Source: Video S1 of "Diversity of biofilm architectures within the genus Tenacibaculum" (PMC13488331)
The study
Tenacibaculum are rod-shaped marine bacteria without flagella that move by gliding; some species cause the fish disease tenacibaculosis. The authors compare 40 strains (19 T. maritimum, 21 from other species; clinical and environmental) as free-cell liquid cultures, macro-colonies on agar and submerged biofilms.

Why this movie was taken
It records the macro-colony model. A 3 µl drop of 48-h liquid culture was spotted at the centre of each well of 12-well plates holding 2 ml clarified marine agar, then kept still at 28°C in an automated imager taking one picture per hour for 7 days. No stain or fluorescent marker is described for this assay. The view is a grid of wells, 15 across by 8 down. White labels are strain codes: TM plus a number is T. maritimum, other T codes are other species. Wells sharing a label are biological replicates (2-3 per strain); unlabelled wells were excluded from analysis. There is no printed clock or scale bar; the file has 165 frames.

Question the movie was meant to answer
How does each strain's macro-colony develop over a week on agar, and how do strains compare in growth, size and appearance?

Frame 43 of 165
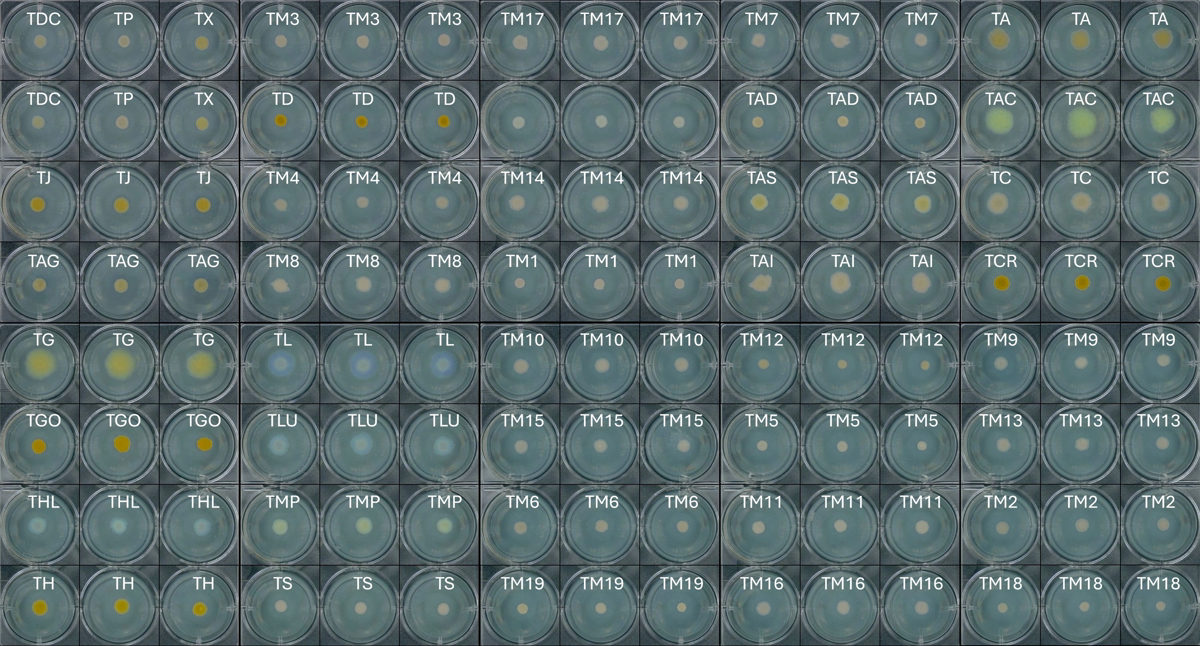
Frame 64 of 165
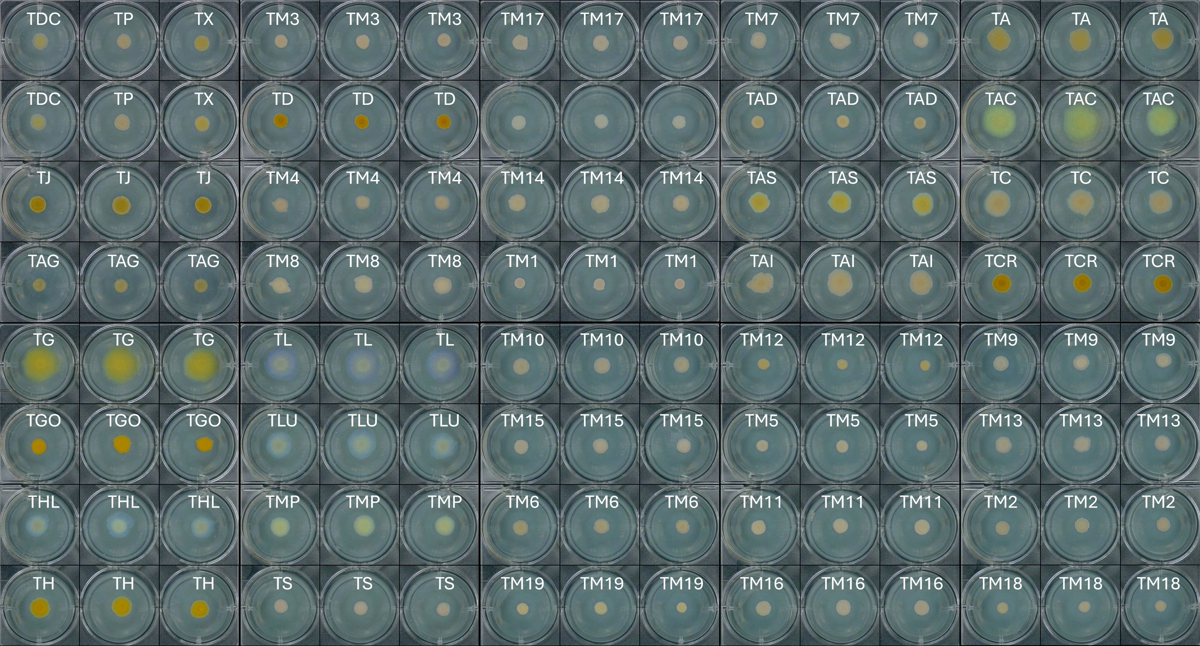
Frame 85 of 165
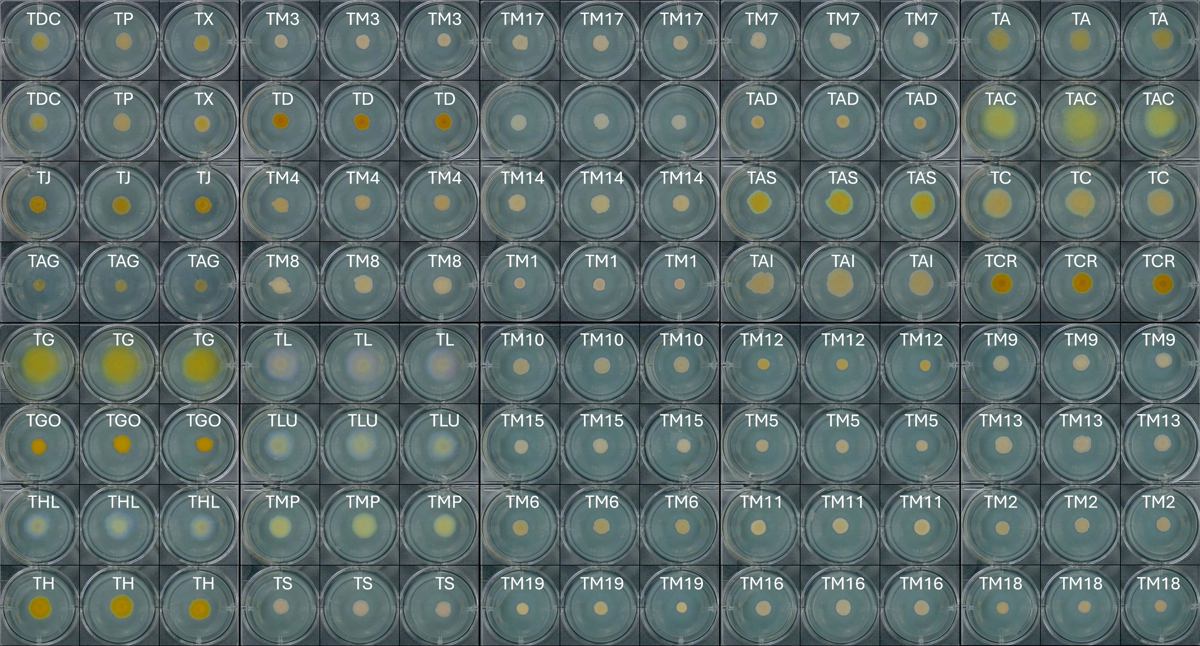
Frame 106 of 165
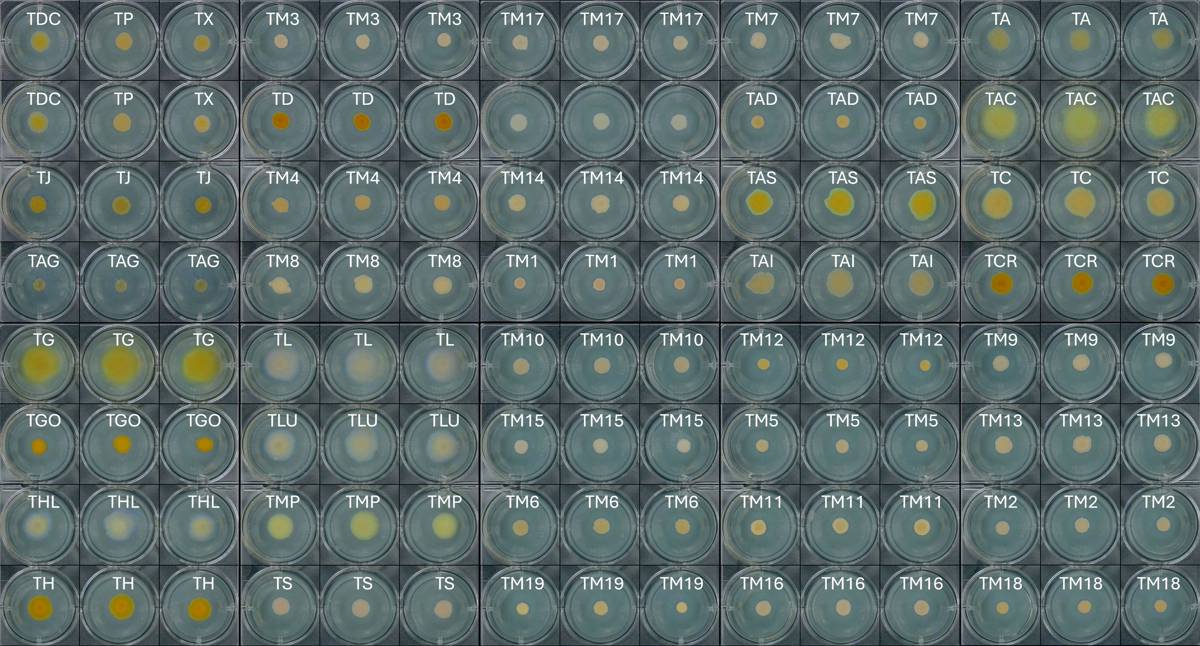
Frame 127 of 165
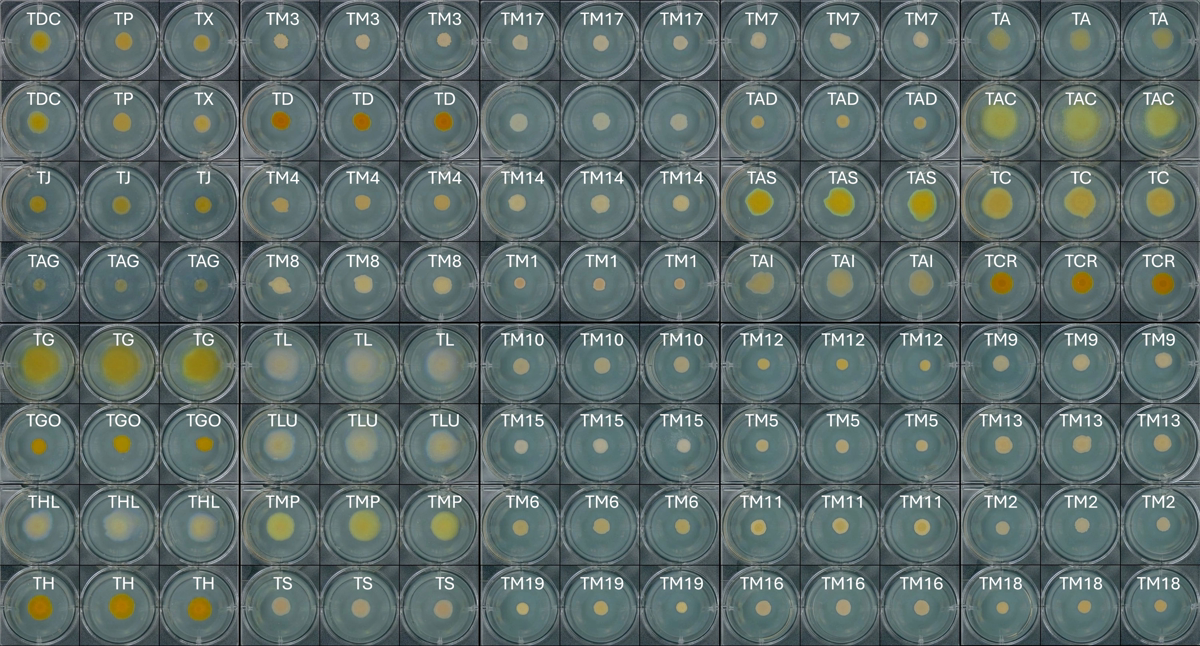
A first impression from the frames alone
TAG clears an already clarified agar far beyond a colony that has stopped growing. Seen: the agar around TAG becomes darker and more transparent from about 38-43 h. The zone keeps widening after the colony stops (about 63 h) and takes in most of the well by about 105 h, in every replicate. TDC, TP and TX share the plate and show almost none, so lighting is an unlikely cause. Established: the medium was clarified, so coarse insoluble food particles should be scarce, and marine agars can carry fine mineral or iron precipitate. Inference: the released factor may dissolve residual haze by acidification, iron chelation (siderophore-like) or protease action rather than digest the agar polymer. An agarase remains possible. Reach beyond the colony points to a diffusible product or pH wave.

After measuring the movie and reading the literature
Two marine bacteria clear agar beyond their colonies
The gel around Tenacibaculum agarivorans, and also around T. jejuense which the first reader missed, darkens outward to the well wall after the colonies stop spreading, probably because a secreted product is digesting the agar, although no chemical test was done.

The observation holds: in 3 of 3 TAG wells the agar around the colony darkens by about 12 grey levels, while plastic between wells is stable and most other strains stay flat or brighten. The cause is untested. No iodine stain, supernatant test or uninoculated well exists, and the movie cannot supply one.

Darkening begins beside the TAG colony at frames 17-19, about 20 h before it was noticed by eye. The colony is widest around frames 45-55, then looks slightly smaller, while the dark zone continues to the wall region and deepens to the end.

The first reader missed TJ. On the same plate, 3 of 3 TJ wells do the same, starting at frames 28-33. TAG and TJ supply the six most darkened wells of 120; the next is less than half as strong.

The supplement identifies TAG as T. agarivorans HZ1T and TJ as T. jejuense, neighbours on the strain tree. T. agarivorans is named for degrading agar (memory; description not opened). The first reader favoured dissolved haze and left agarase as possible. I reverse that order.

The movie adds limited support. In 4 of 4 off-centre TAG/TJ wells a shadow edge on the agar moves inward by 2-2.5 pixels; 0 of 59 off-centre controls move by 1 pixel. Adding the measured smooth darkening to other wells does not move the edge by more than half a pixel. This suggests that the gel surface changed shape, as softened or digested agar would. No height was measured. Two results weaken it: in the centre column 4 of 29 controls also shift, so TAG2 and TJ2 tell nothing, and the bright crescent in the same four wells is not specific, since 7 of 59 controls brighten by over 4 levels.

Pigment is unlikely for TAG because red falls most. TJ has an added yellow component. Protease is unlikely because labelled T. maritimum wells do not clear. Strain and plate position are confounded, but the colony-centred start and strain-specific timing argue against a plate effect. T. amylolyticum in the same branch does not clear. The spreading law does not separate mechanisms.

I found nothing about agar clearing in the source text, supplement text or Figs. S1, S3 and S4. Main Fig. 1 could not be opened.

The nearest paper opened, PMC10652895, reads such zones as agarolysis in other genera. For T. agarivorans the result is expected. What may be new is T. jejuense; iodine staining and a search of its genome for agarase genes would settle it.

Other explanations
(1) Residual mineral or iron haze dissolved by acid, chelation or siderophore, the first reader's leading option: about 10% for TAG, 20% for TJ. For: near-neutral, far-reaching loss of scatter; agar was only decanted. Against: smooth darkening alone does not move the shadow edge; TAG is a named agar degrader.
(2) Protease on protein haze: about 3%. For: the source calls T. maritimum highly proteolytic. Against: none of the labelled T. maritimum wells clears (largest fall -1.5).
(3) Lighting, condensation, drying or plate position: under 2%. For: TAG and TJ fill the lower half of one plate, so position and strain are confounded, and there is no uninoculated well. Against: colony-centred onset, different timing in the two strains, stable plastic, flat TDC/TX on the same plate and unaffected TM4/TM8 on the next plate.
(4) Diffusing pigment: under 3% for TAG because red falls most. For TJ it contributes near the colony (TJ2 end/base R 0.95, B 0.80), but red also falls by 9-11 levels at r 14-22.

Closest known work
Nearest opened: PMC10652895, agarolytic marine bacteria found by pitting, with clearing around colonies read as agarolysis. Same phenomenon; differs in genera (Cellulophaga, Vibrio, Flammeovirga, Pseudoalteromonas) and shows stills. Also opened: PMC2817930, agarase review, most enzymes extracellular, no Tenacibaculum match; PMC10163077, Aquimarina beta-agarase, same phylum; PMC9864904, lists T. agarivorans HZ1T and T. jejuense genomes, no agarase match; PMC12300813, Tenacibaculum media, no match. Not opened: PMC9501601 (agarolytic Flavobacterium faecale); the T. agarivorans species description, not found in PMC and cited from memory. Left as possibly new: the hourly time course, and clearing by T. jejuense, for which ten title/abstract searches found no report; that is weak evidence of absence.

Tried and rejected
Square-root-of-time test: inconclusive, and unusable in four of six wells because the crescent disturbs arrival order. Gradient energy as a transparency measure: rises about 8-14% in TAG/TJ but 15% in TDC, not used. Crescent brightening as a stand-alone proof of surface change: withdrawn, since 7 of 59 off-centre controls also exceed +4. Edge shift in centre-column wells: not used, 4 of 29 controls shift. Smooth darkening as the cause of the off-centre edge shift: tested by adding it to other wells, does not reproduce it. Late TG darkening: small and confounded with its large pigmented colony. No mm conversion, as there is no scale bar.

